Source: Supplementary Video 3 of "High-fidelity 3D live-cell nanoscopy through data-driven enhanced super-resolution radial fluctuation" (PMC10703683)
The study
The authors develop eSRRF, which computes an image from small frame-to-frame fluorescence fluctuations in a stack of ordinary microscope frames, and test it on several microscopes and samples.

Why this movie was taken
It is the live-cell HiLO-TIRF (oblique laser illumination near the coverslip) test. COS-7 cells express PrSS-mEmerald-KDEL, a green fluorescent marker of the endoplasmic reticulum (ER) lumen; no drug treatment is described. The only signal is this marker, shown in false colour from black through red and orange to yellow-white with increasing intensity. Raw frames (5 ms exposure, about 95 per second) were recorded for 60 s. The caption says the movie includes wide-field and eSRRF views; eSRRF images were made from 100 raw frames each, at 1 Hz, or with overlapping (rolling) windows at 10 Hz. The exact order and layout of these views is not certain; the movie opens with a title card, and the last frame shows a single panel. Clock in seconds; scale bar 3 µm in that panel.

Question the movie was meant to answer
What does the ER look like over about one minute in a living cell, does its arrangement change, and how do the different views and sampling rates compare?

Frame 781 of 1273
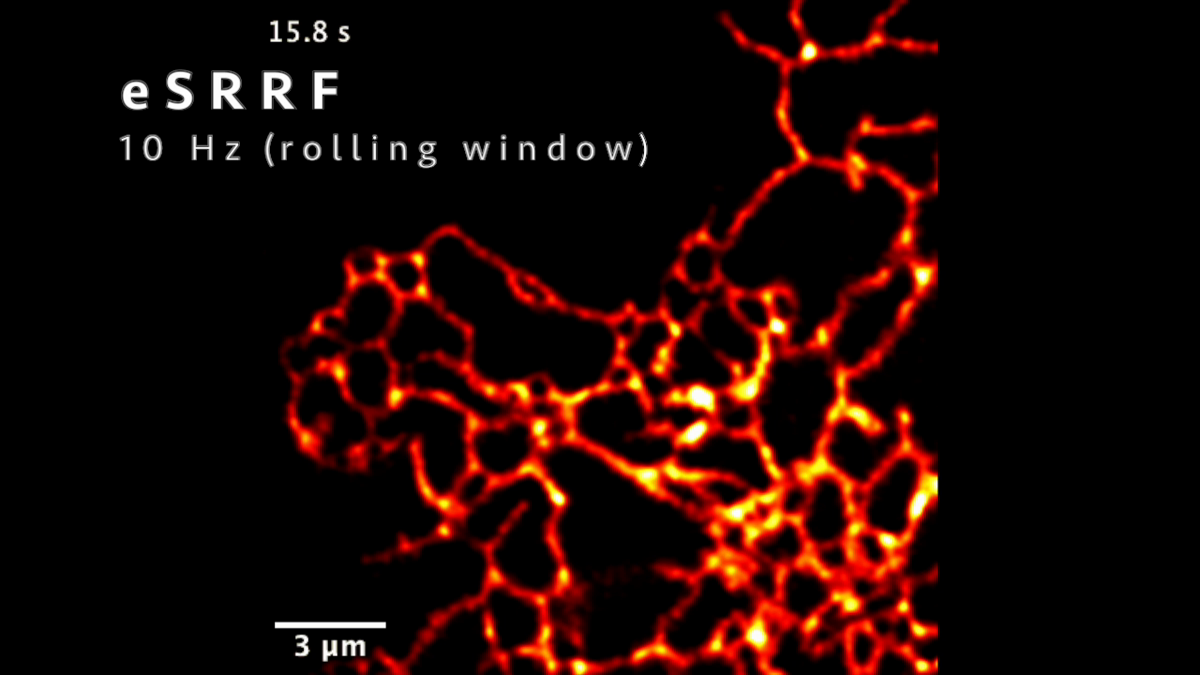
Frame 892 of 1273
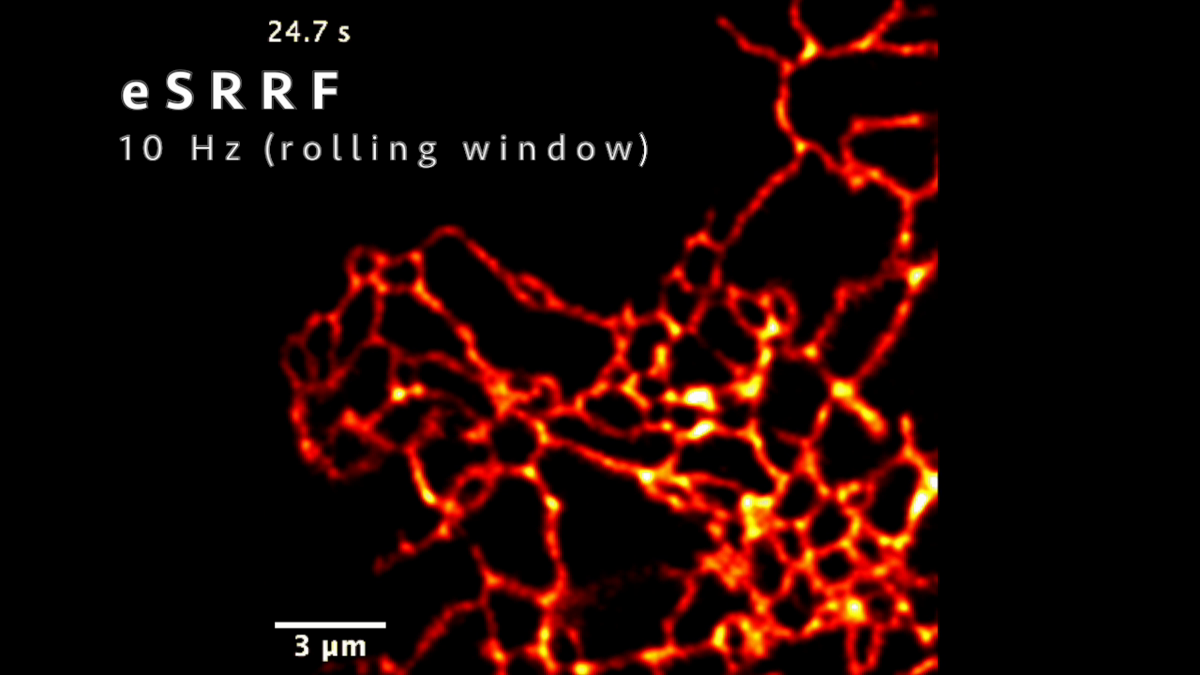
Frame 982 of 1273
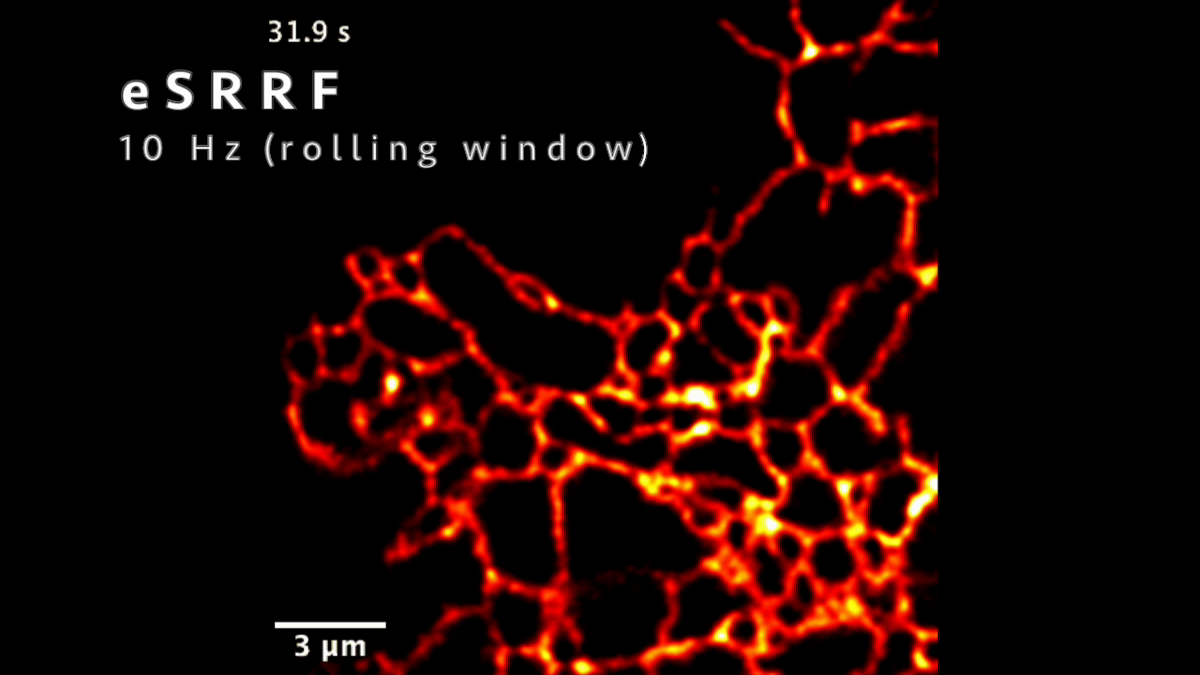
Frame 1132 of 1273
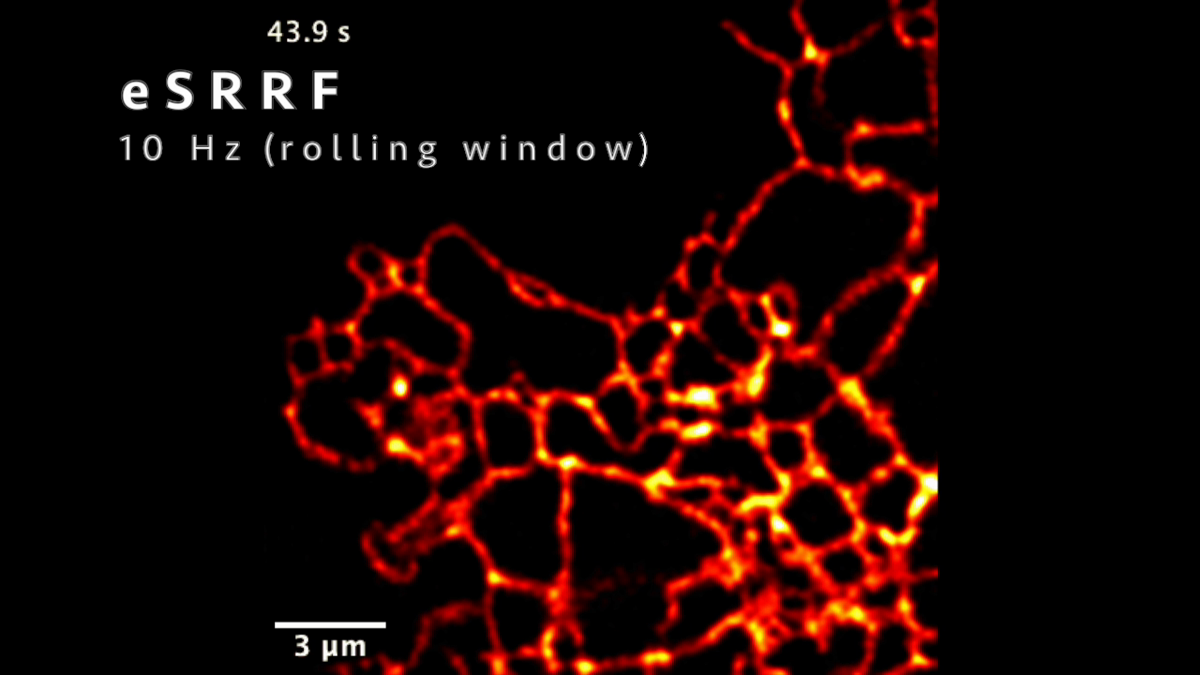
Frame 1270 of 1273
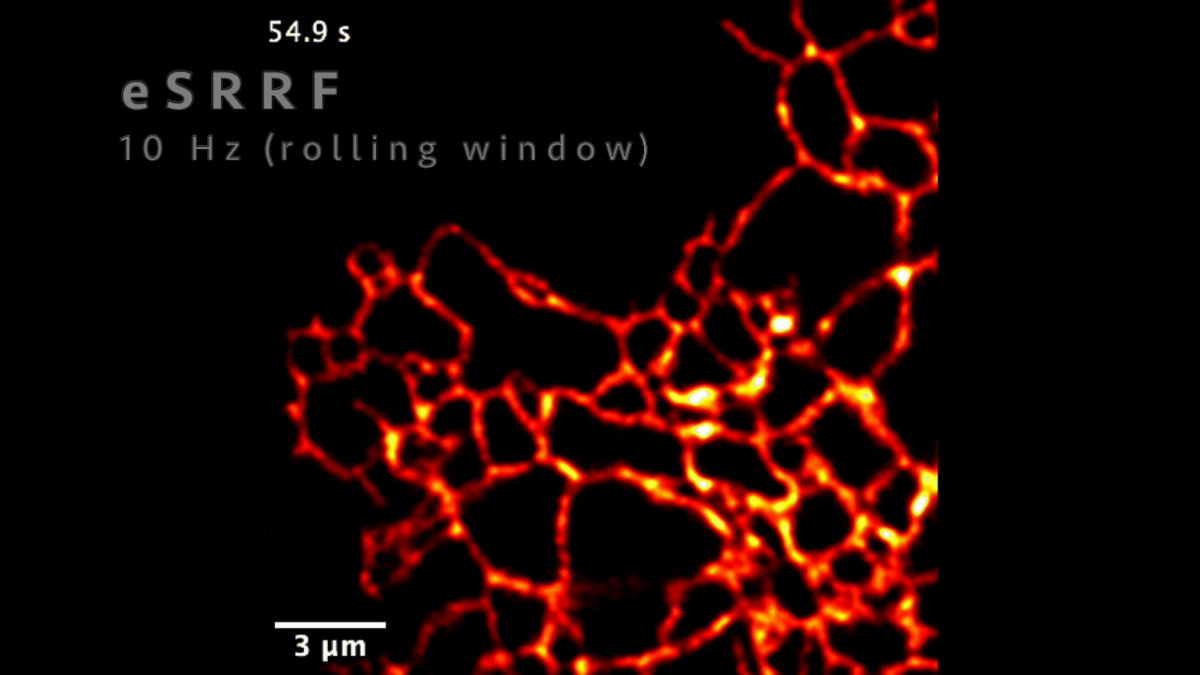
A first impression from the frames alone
Two facing free ER ends stay close for about 20 s before they join. Seen: from about 20 s a thick, bright limb ends blindly, facing a short upright stub across a gap well under 1 µm. Both ends remain through about 37.6 s. They almost touch near 40.5 s and form a continuous polygon edge by 43.4–43.9 s. The 1 Hz images agree (gap at 36–37 s, continuous at 43.0 s). The notes did not report this. Inference: other crosslinks here cross gaps and hold within one to a few seconds, so close approach alone does not set when tubules connect. The limb might be held short of contact by an obstacle, lack active atlastin at its tip, or wait for another pull. Alternatively, the gap was bridged above the illuminated layer throughout.

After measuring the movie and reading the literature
Two facing ER ends part, linger, then join
In one event in one living monkey-kidney (COS-7) cell, two neighbouring branches of the endoplasmic reticulum that had appeared to touch came apart, stayed about 0.7 micrometres apart (centre to centre) for roughly 12 to 16 seconds, drew closer and became one continuous edge; nothing here shows that fusion was being held back.

What could not be tested comes first. The movie has no clean wide-field view of the gap after about 13 s, one focal plane, one lumen marker and no microtubule or atlastin label. So neither the cause of the pause nor true separation of the lumens can be shown. This is one event in one cell.

The endoplasmic reticulum (ER) is a net of tubules that constantly slide, break up and reconnect. The first reader saw a thick limb and a short stub facing each other and proposed that closeness alone does not decide when tubules join.

The pair is real. From 16 to 28 s they lie 0.71-0.74 µm apart, centre to centre, and 45 of 50 frames show a deep gap. By about 43 s they form one edge. The 1 Hz images, from the same raw data, agree.

The history differs from the report. The same structures appear to touch at 5.5-10 s, also in wide-field, and separate near 10.3 s. A small loop then fills in and leaves the thick limb. From 28 s the ends draw together and the gap flickers: deep in only 9 of 33 frames at 28-36 s and 0 of 17 at 36-40 s. They join tip to side.

Could a faint bridge have been present? An approximate simulation shows that this processing darkens real bridges; even one as bright as the stub gives a valley ratio of only 0.4-0.5. A gap is likely at 16-28 s, though a faint strand is not excluded, and it is uncertain afterwards.

The interpretation does not follow. During the deep gap the ends are about 0.3-0.4 µm apart edge to edge, too far for fusion, so no delay at contact is shown. Other crosslinks do not always hold: of two inspected, one retracts within about 2 s and one joins. Nor are long-lived free ends special here: two others persist in all eight frames sampled over about 46 s, one about 0.9 µm from a tubule it never joins. Against an ordinary reading, the literature calls free ends rare unless anchored (PMC5021524), and the early contact that parted could have been an unfused one.

The source paper includes the site in Fig. 3d without comment; Extended Data Figs 1 and 7 do not show the event recognisably. The nearest work, on COS-7 tips that fuse or retract (PMC11494354), already shows that approach does not guarantee joining. What remains new is one touch-part-linger-rejoin sequence, best read as ordinary rearrangement.

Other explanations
These overlap and need not sum to 100%; all probabilities are my judgement.

1. Already bridged by a dim or out-of-plane strand: about 15% for 16-28 s, about 50% for 28-40 s. For: eSRRF darkens bridges in simulation; wide-field at 12 s dips only about 10% (251 against 278 display units) where eSRRF is near-black; 0 of 17 frames are deep-gap at 36-40 s. Against: 45 of 50 frames at 16-28 s are below 0.21, fitting no bridge or one well below stub brightness. Decisive tests not available.

2. Contact without fusion (atlastin-limited or tethered): about 7% for the linger; it remains open for the contact at 5.5-10 s. For: that contact parted, and reconstituted Sey1p vesicles often tether without fusing (PMC5562884). Against: ends not in contact during the deep gap. No atlastin label.

3. Physical obstacle: about 10%. For: distance steady at 0.71-0.74 µm for about 12 s. Against: nothing visible; unlabelled.

4. Tubule fission at 10 s and later refusion: about 10%. For: a connected-looking site separates. Against: could be overlap; no constriction and snap-back was measured.

5. Processing or playback artefact: under 5%. The gap appears at both sampling rates and wide-field shows the early contact and the beginning of separation.

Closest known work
NEAREST: PMC11494354 (opened). In COS-7 ER, newly grown tubule tips either fuse or retract (catastrophe 0.25 per s, mean speed 1.09 µm/s, success falls with gap size); loop closure and pinning are modelled. Same: approach does not guarantee joining; loops close. Differs: fast new tips, not slow facing ends. Left as new: only the sequence touch, part, linger, rejoin, seen once.

PMC5021524 (opened): free ends rarely seen, anchored to motors or microtubule tips; atlastin may tether unfused tubules. Differs: no such gap history in the passages read.

PMC5562884 (opened): reconstituted Sey1p vesicles tether and mostly fail to fuse. Differs: in vitro and in contact.

PMC6876568 (opened): ER scission and retraction in COS-7 overexpressing reticulon. Differs: overexpression; no delayed rejoining in the passages read.

PMC8355327 (opened): tubule contour dynamics; nothing on free-end joining in the passages found.

PMC6528812 (recalled as a likely paper on fast peripheral ER) is not in the open collection.

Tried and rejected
- A constant 20 s wait at close range: rejected. The gap opens near 10 s, narrows from 28 s and is never deep at 36-40 s (0 of 17 frames).
- Free-end census by tracker: 719 tracks of at least 1 s, median 2.6 s; 16 of at least 10 s with at least 93% detection, including our stub (0.5-34.3 s) and limb (13.7-34.3 s). Checked by eye: the tracker's 53.8 s 'end' at (359,253) is false, a faint continuous tubule broken by the threshold; one near (662,429) is in a crowded area and unclear; the tip near (725,25) and stub near (705,235) are real. The census is therefore not a base rate.
- Wide-field test of the 16-40 s gap: impossible.
- First simulation gave no output; a smaller one ran. It omits motion, axial structure and the display colour map.
- Matching Extended Data Fig. 7 to this site: not achieved.

